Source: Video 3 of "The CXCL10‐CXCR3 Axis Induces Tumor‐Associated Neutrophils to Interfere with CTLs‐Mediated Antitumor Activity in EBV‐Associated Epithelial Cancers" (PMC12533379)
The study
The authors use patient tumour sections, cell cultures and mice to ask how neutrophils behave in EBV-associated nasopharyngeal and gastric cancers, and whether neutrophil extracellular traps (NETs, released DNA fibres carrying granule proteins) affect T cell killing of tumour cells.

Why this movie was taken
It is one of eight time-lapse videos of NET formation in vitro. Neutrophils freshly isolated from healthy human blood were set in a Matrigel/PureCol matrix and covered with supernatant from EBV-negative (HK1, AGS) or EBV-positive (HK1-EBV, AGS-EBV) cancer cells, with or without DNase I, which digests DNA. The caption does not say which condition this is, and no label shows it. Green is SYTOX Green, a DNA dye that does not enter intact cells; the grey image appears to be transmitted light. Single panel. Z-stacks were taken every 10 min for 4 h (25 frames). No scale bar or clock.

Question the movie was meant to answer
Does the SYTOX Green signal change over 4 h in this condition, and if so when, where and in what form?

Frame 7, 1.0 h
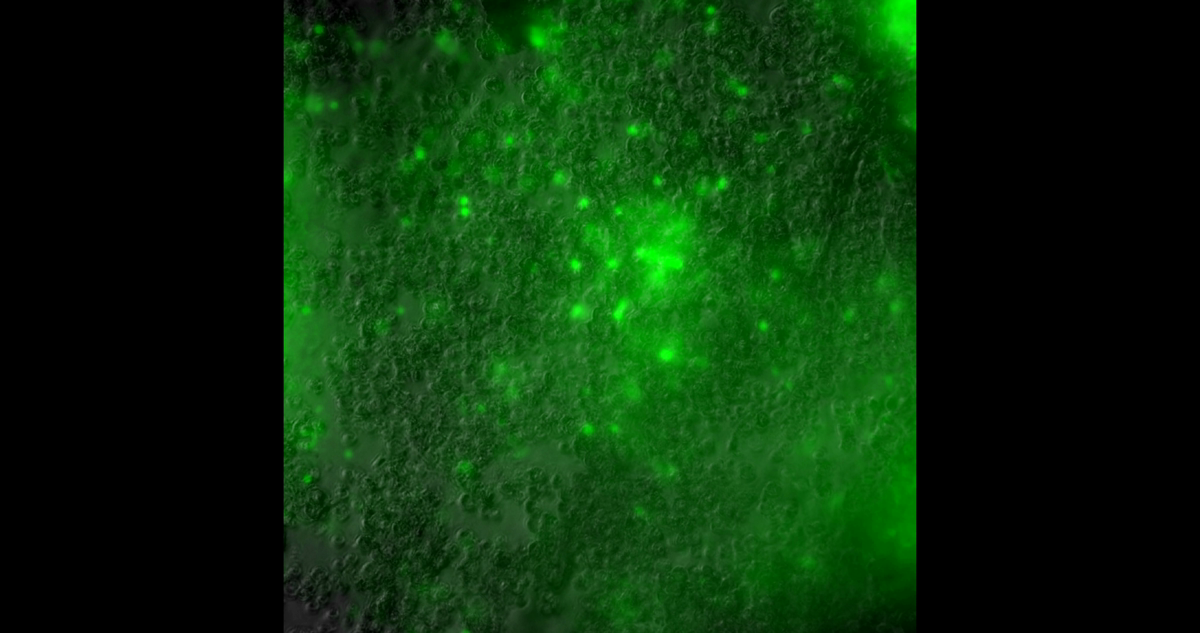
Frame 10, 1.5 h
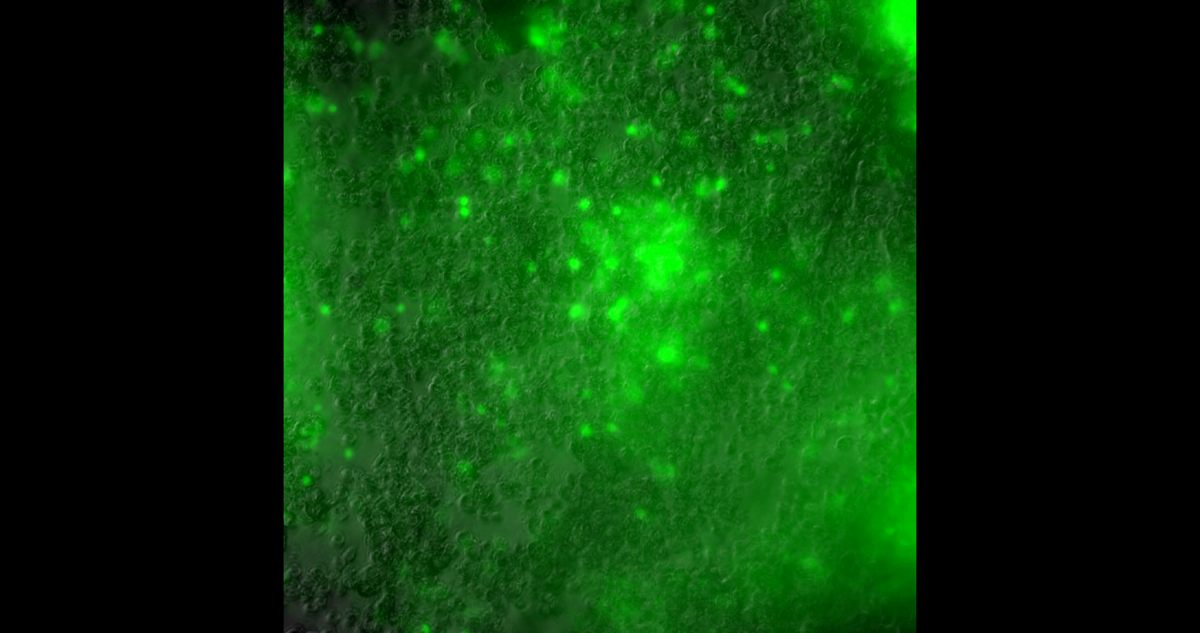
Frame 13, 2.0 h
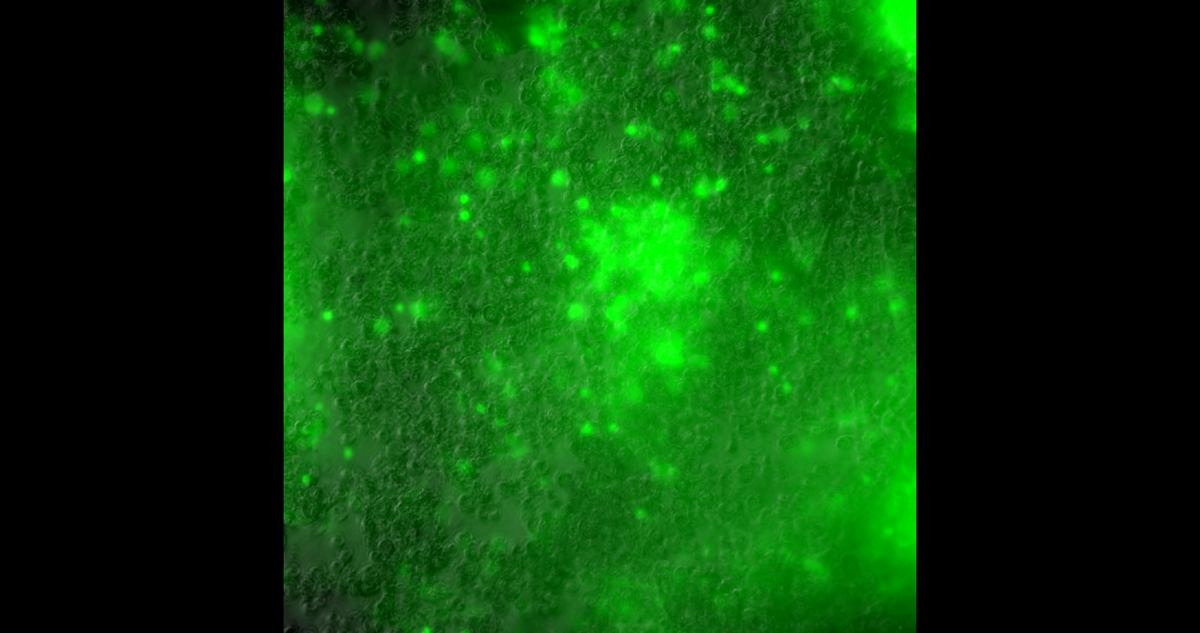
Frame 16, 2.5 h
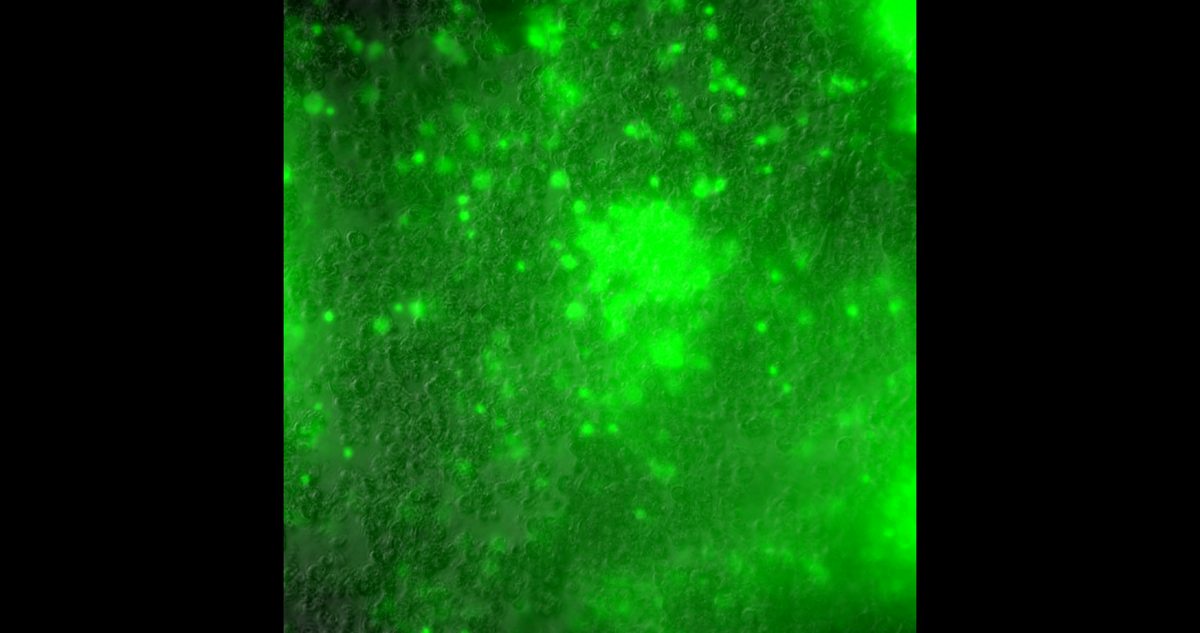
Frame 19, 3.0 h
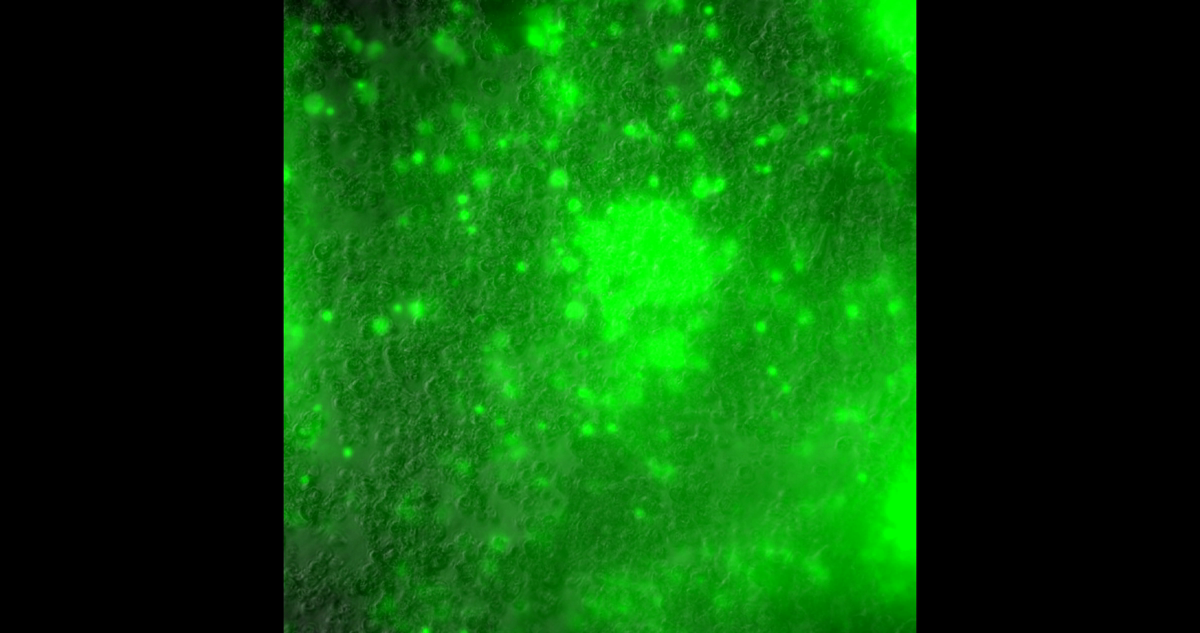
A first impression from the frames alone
The DNA cloud grows for about an hour, then its border nearly stops while live neighbours remain beside it. In the frames, the central patch becomes a mass many cells wide between about 1.0 and 2.0 h. Its outline then hardly advances to 4.0 h, although gaps inside it fill and intact-looking, dye-excluding neutrophils lie against it. Unlimited spread of a death signal between neighbours would predict continued outward growth, and free diffusion of DNA would predict a fading, widening edge. Inference: spread is limited by something local, such as a finite group of primed or damaged cells, chromatin held in the gel, a short-range signal, or live cells walling off the focus. Neutrophil swarms are known to limit themselves, but no recruitment to the cloud is clear here. Display saturation could hide changes inside but should not stop a border from moving.

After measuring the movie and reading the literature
DNA cloud mostly brightens in place
A glowing DNA patch among neutrophils looks as if it spreads and then stops, but its faint outline is already there in the first frame, and most of the change is brightening in place until the display saturates, so a biological stop is not shown.

The tests that would settle this could not be run: raw z-stacks and a viability label are not available, and conditions are unlabelled. What follows concerns one cloud in one movie.

The first reader saw a cloud of neutrophil DNA expand for about an hour, then halt beside live neighbours, and inferred a local brake on spreading death. The patch is real. A mass many cells wide consolidates between 1 and 2 h and its gaps fill. Above the rising background its area slows, from 8,100 px at 1 h to 18,354 at 2 h and 25,006 at 4 h.

The stop depends on the threshold. With a fixed cut-off of 200 the patch grows from 8,458 px at 2 h to 26,921 at 4 h. Nor is there a clear front to stop. A faint footprint exists in the first frame, and from 1 to 2 h the border profile advanced in 0 of 12 sectors, under three definitions of the border. Just outside the border, where little is clipped, the profile keeps its shape or steepens to 4 h. These tests would show about one cell of blurred travel, not less.

Some results cut the other way. The steepest edge moved out by more than 12 px on 8 of 36 rays from 1 to 2 h and on 10 of 36 from 2 to 4 h. A model with no spread, only field-wide brightening and clipping, nearly reproduces the 4 h area (24,365 against 25,748 px) but falls short at 2 h (3,835 against 8,465), and border brightness exceeds it by up to about 20%. Some genuine local lysis or swelling is therefore likely. After 2 h the inside of the border is too clipped to judge.

Live neighbours are not established: transmitted-light texture is the same inside and outside the cloud. Only 36 new-spot events were detected, 3 within 20 px of the border, too few to test contagion. None of five other movies has a comparable cloud.

The paper's text and legends do not describe spread or arrest; the Fig. S3 image could not be opened. Spatially restricted NET propagation is already published with labelled naive cells (PMC10980821), and nothing new is established here. Reading: a pre-existing clump mostly brightens in place, with some local filling. How the clump arose and why brightening slows are inferences left untested.

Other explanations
1. Real local lysis filling and slightly enlarging the clump, slowing as susceptible cells run out. About 20% as the main account, about 60% as a contributor. For: model shortfall at 2 h, 8 and 10 of 36 rays moving >12 px. Against: 0 of 12 sectors with an advancing outer profile from 1 to 2 h.
2. Spreading death signal with an active stop (short-range signal, swarm self-limitation). About 6%. For: background-corrected area slows; automated onsets from 1 to 2 h are densest within 20 px of the border (2 events, 1.37 per 10,000 px, against 0.28 at 100-200 px, 4 events). Against: those counts are too small, within 20 px the total is 3 of 36 events, and no ordered front was found.
3. Live cells walling it off. About 2%. Untested: transmitted-light texture is the same inside (sd 9.7) and outside (9.7) at 4 h, so neither viability nor the plane of the cloud can be read. Live, dye-excluding neighbours are not established.
4. DNA held in the gel. About 30% as a contributor. The outer profile does not broaden, as immobile DNA would predict, but continuing release could mask diffusion; untested.

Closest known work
PMC10980821 (opened): a plaque of NETotic cells induces secondary NETosis in naive neutrophils, increasing over time with diminishing gain but restricted to near the plaque. Same: the idea of local, limited NET spread. Differs: dHL-60 cells, ionomycin-made plaque and separately labelled naive cells, so propagation is measured there and is not here. Left as new here: nothing established.
PMC8648768 (opened): commentary on GRK2-mediated self-limited swarming. Same: self-limited clusters. Differs: migration, not DNA spread.
PMC8298094 (not opened, search listing only): pioneer neutrophils release chromatin in zebrafish swarms.

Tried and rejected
Fixed thresholds alone (confounded by rising background). Steepest edge including the core (jumps as the centre clips). Raw half-time by radius: frame 8-9 in every ring, but a synthetic front gave only 6-11, so weak. Sharp synthetic front as sole control (overstated power; replaced by blurred fronts). Outer/inner ratio after 2 h (inner band clipped). Onset map (36 events, too few). Border-cell viability from transmitted light (not readable). Assigning conditions (unlabelled; Fig. S3 not viewable).

